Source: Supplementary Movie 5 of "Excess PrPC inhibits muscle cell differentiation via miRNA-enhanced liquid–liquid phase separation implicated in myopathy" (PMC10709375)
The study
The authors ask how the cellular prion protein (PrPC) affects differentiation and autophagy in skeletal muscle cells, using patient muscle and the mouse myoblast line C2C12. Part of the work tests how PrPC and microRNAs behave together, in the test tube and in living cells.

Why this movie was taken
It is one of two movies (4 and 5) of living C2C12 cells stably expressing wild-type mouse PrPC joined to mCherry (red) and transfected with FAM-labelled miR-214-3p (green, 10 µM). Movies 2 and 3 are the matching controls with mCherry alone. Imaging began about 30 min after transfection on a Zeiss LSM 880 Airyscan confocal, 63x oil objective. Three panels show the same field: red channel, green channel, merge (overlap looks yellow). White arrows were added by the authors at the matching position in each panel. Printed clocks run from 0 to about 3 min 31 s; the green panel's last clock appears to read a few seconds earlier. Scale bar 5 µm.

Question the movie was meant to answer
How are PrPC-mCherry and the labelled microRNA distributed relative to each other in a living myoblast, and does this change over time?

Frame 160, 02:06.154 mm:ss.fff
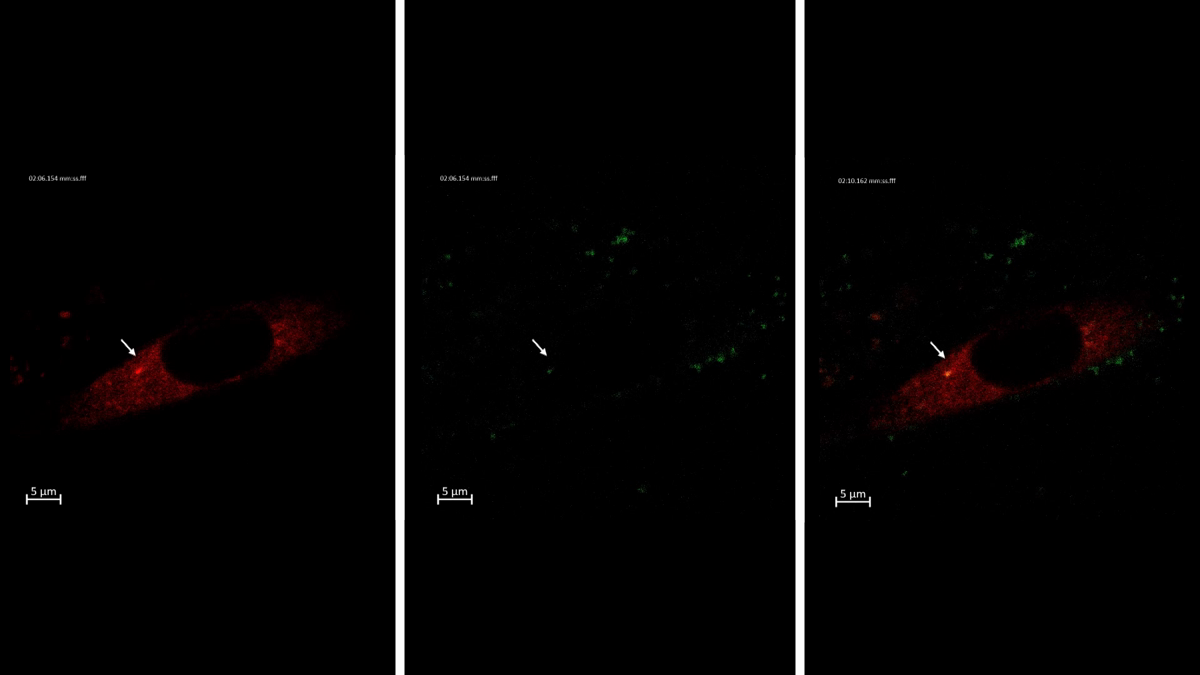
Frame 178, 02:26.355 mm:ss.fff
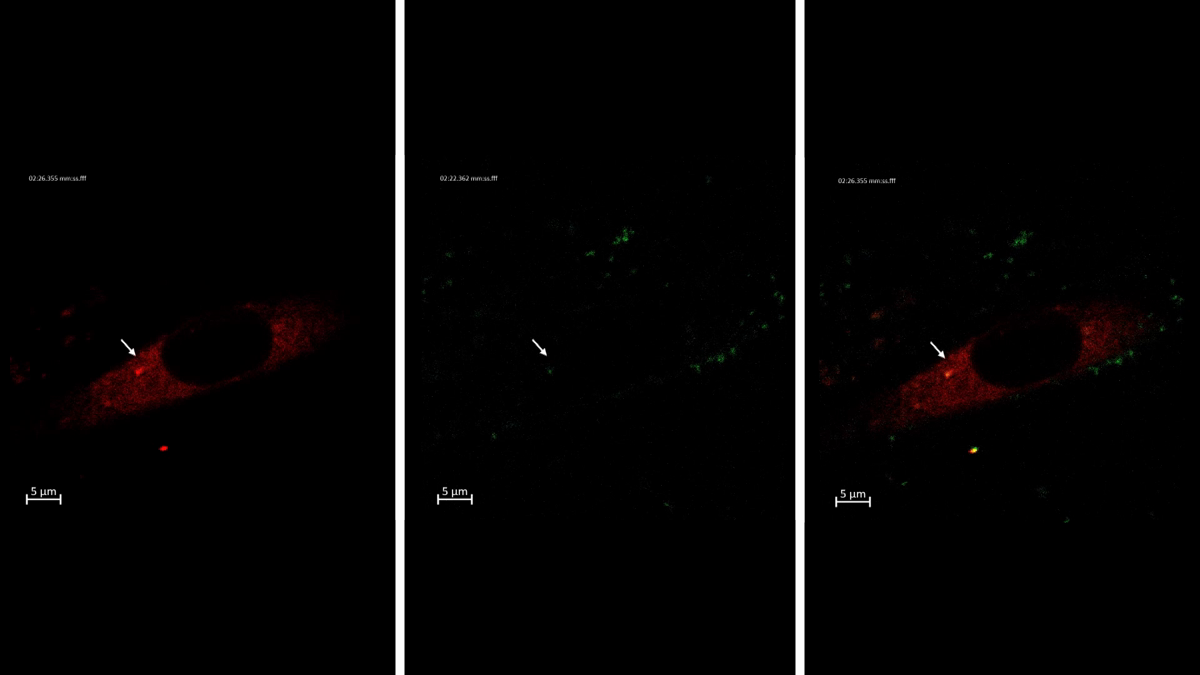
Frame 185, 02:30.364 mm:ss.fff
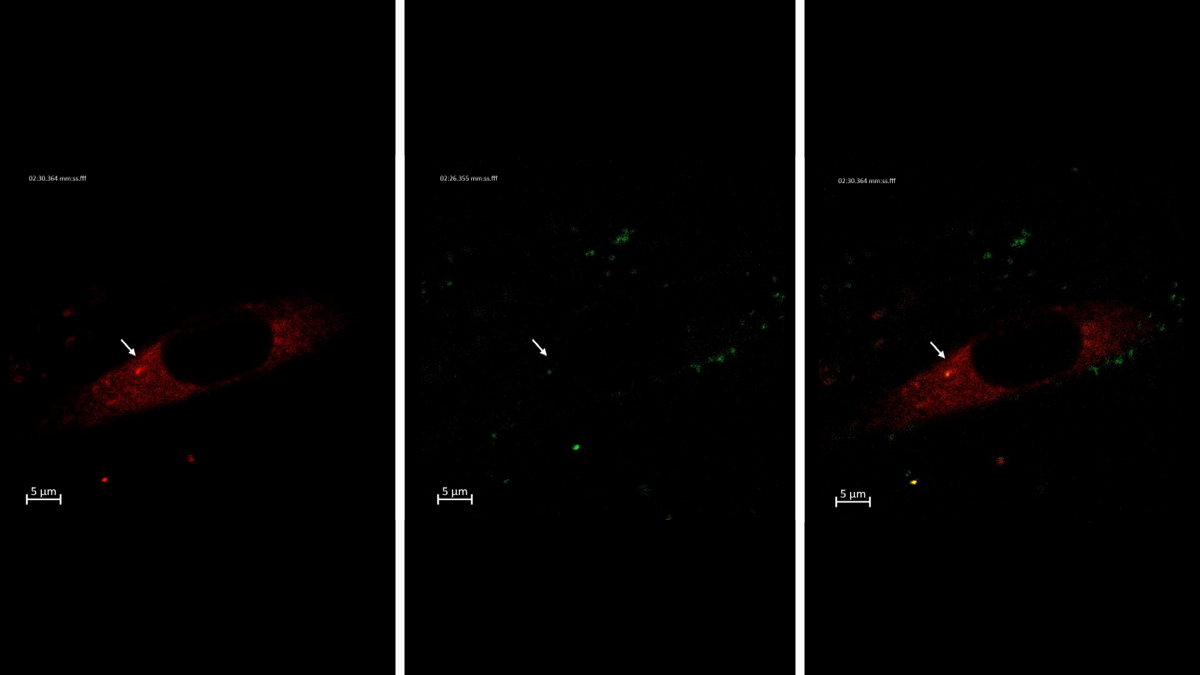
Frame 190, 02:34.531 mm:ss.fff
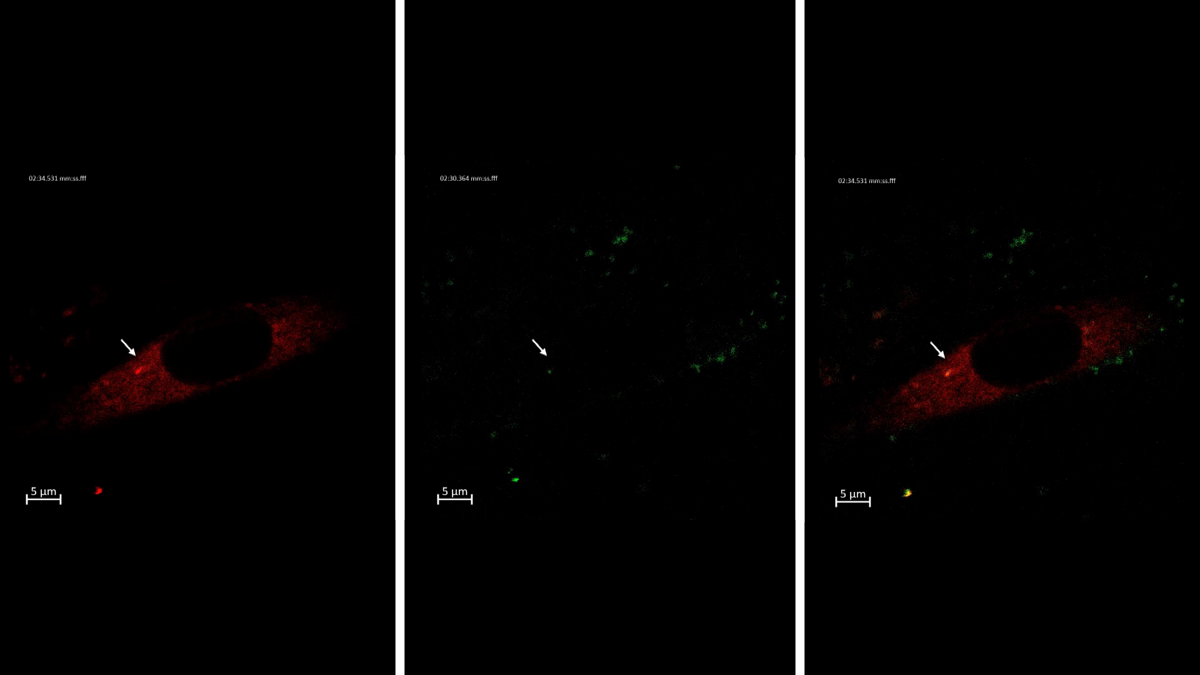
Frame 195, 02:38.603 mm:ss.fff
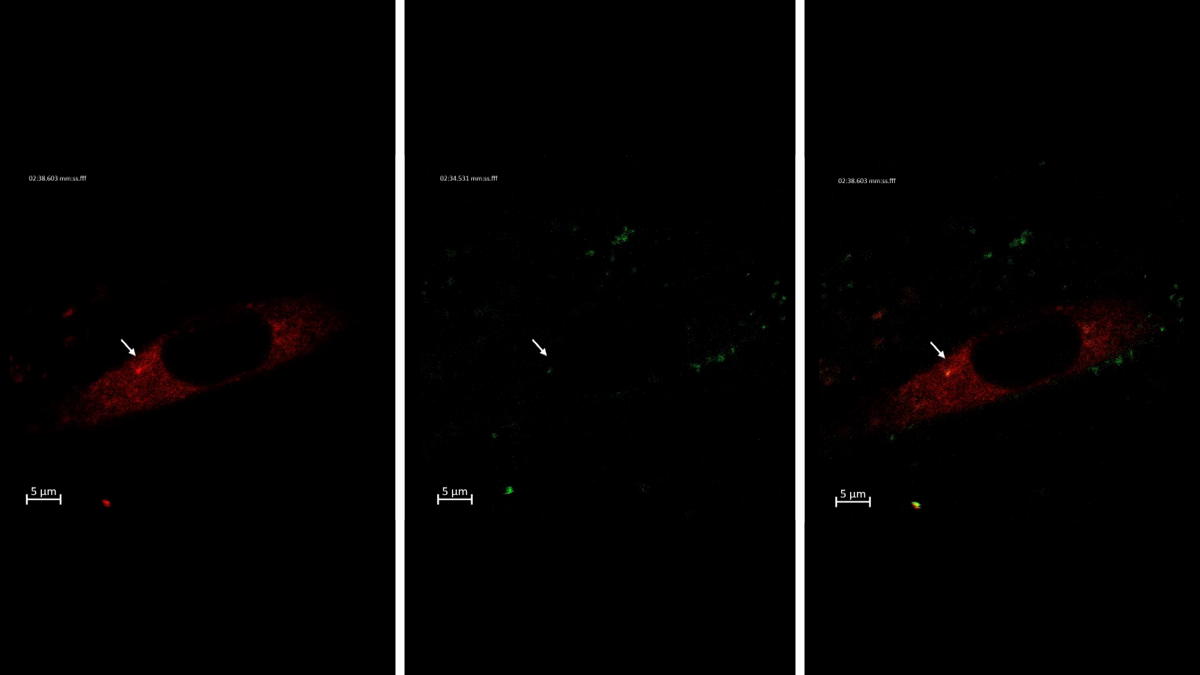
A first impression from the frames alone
Two PrPC puncta with unequal miRNA become one compact body that does not separate again. Seen: two puncta about 0.8 µm apart are resolved to about 118 s. They become one short rod by 122–126 s and stay one body to 211 s. An approach near 57–61 s reversed by 69–73 s. Inference: a failed encounter followed by a completed one would fit endosome docking then fusion, or late coalescence of viscous condensates. Almost two minutes of adhesion is slow for freely fusing liquid droplets, so a surface barrier, a membrane or gel-like material would be implied. Rotation of a joined pair, or loss of one lobe from the thin section, remains possible.

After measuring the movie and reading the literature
Two prion-protein spots draw closer, not visibly fused
In one pair of prion-protein spots in one cell, the two stop being separately visible about two minutes into the movie but remain a rod with most of their light, so they probably moved closer or tilted below the microscope's resolution, and nothing shows that they fused.

The tests that would settle this, z-stacks, half-bleach mixing and organelle markers, cannot be run on this file. What follows concerns one pair in one myoblast.

The authors' arrow marks two PrPC-mCherry spots beside the nucleus; the brighter carries most of the labelled miRNA. The first reader saw them become one compact body at about two minutes and never part.

The loss of resolution is real. Among 53 true time points, the dip between the spots is present in 12 of 14 to 53 s, in none of 4 at 57-69 s (1 of 4 in the merge), in 12 of 12 at 73-118 s and in 1 of 23 afterwards, that one doubtful. Cell drift and image texture do not explain it.

The compact body is not seen. The late object is a rod with sigma 0.47 by 0.27 um that does not round up over about 90 s. Rearranging the movie's own earlier frames, a round merger should give 0.32 by 0.29 um and a peak of 321; measured peaks are 231-239. Removing the second spot should leave a boxed signal of 3953; measured is 6568-6924, against 6897 before. So complete fusion into a sphere and complete disappearance are both excluded, within these simulations.

Between these extremes the measures disagree. The box keeps 94-97% of the light, two-lobe fits 84-91%, and the ellipse 66-70%, where a conserved closer pair would give 85%. A joint grid prefers a spacing near 0.6 um with the far spot at 70-85% of its light, but fits imperfectly (chi2 23-28 on four measures; 52 for all light kept). Averaged images alone slightly prefer the old spacing with a weaker spot. Green summed over the pair follows its earlier decline (1.03). The simplest reading is a pair that moved closer, or tilted in depth, to below the resolving limit. One plane cannot tell which.

The unresolved interval at 57-69 s came apart again, so losing the dip does not demonstrate joining. Nor was contact shown before 118 s, so 'two minutes of adhesion', a surface barrier or a gel is not established; each stays possible and untested.

The paper shows this cell as a still (Fig. 8f) and says that PrPC droplets fused with miRNA droplets, without timing this pair. Its fusion sequence uses a light-driven construct (Fig. 8e), and Fig. 9 has no live imaging. Tethered late endosomes (PMC8186482) and arrested coalescence in vitro (PMC8811844) are known. Five other movies, viewed by eye on sampled frames, showed no comparable pair. This is a modest caution against reading this spot in Movie 5 as droplet fusion.

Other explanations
1) Far body only dims or partly leaves the section, spacing unchanged: about 20%. For: far-lobe flux falls 30-40%, residual 10.8 against 12.5, green at its old place halves. Against: simulated 65% at the old spacing is too long (sigma 0.60 against 0.47) and resolves in 4/11 frames. Complete loss is excluded: box 3953 against 6568-6924.
2) Fusion arrested as a rod (endosomes, or viscous/gel condensate): about 11%. For: lasting unresolved state, most light kept. Against: aspect unchanged for about 90 s; 57-69 s shows that an unresolved state can separate again (0/4 red resolved, then 12/12). Mixing untested.
3) Complete liquid coalescence to a sphere: <2%; predicted sigma 0.32/0.29, peak 321; measured 0.47/0.27 and 231-239.
4) Encoding, drift, bleaching or global focus: about 2%; drift <=0.3 px, texture/mean steady.
The first reader's surface-barrier or gel inference is not supported: before 118 s the lobes were mostly resolved at about 0.9 um and contact was not shown.

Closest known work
PMC10709375 (opened; source) is nearest for the material: same cell as a still, fusion claimed in general; this pair is not timed or measured. PMC8186482 (opened, passages) is nearest for the behaviour: tethered late endocytic organelles with hourglass profiles by EM, and kiss-and-run with untethering discussed, in HeLa; no PrP or miRNA. PMC8811844 (opened, passages): arrested coalescence of FUS LC condensates in vitro. PMC12905493 (opened, passages): review asking that PrP condensates be told from clusters lacking fusion and exchange. Search openings only, not opened: PMC4379730, PMC8610720, PMC4863168, PMC5026700, PMC11788481, PMC7946874. Left as new: only a timed description of one PrPC-miRNA pair that loses resolution, regains it, then loses it lastingly.

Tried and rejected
Circular-aperture photometry put a fall at about 70 s, when the pair moved about 5 px over a different background (8821 to 7150, then 7268), so a slanted-background box was used. Ellipse flux is biased by spacing (10128 to 8646 for a conserved pair at 0.6 um) and was used only beside simulation, where it still argues for some loss. A 2.2 display gamma gives late/mid 0.95. Movie 1 rejected as a fusion control: crowded, unrounded clumps. My first draft favoured a pair with all its light kept; the joint grid did not support that and it was narrowed.

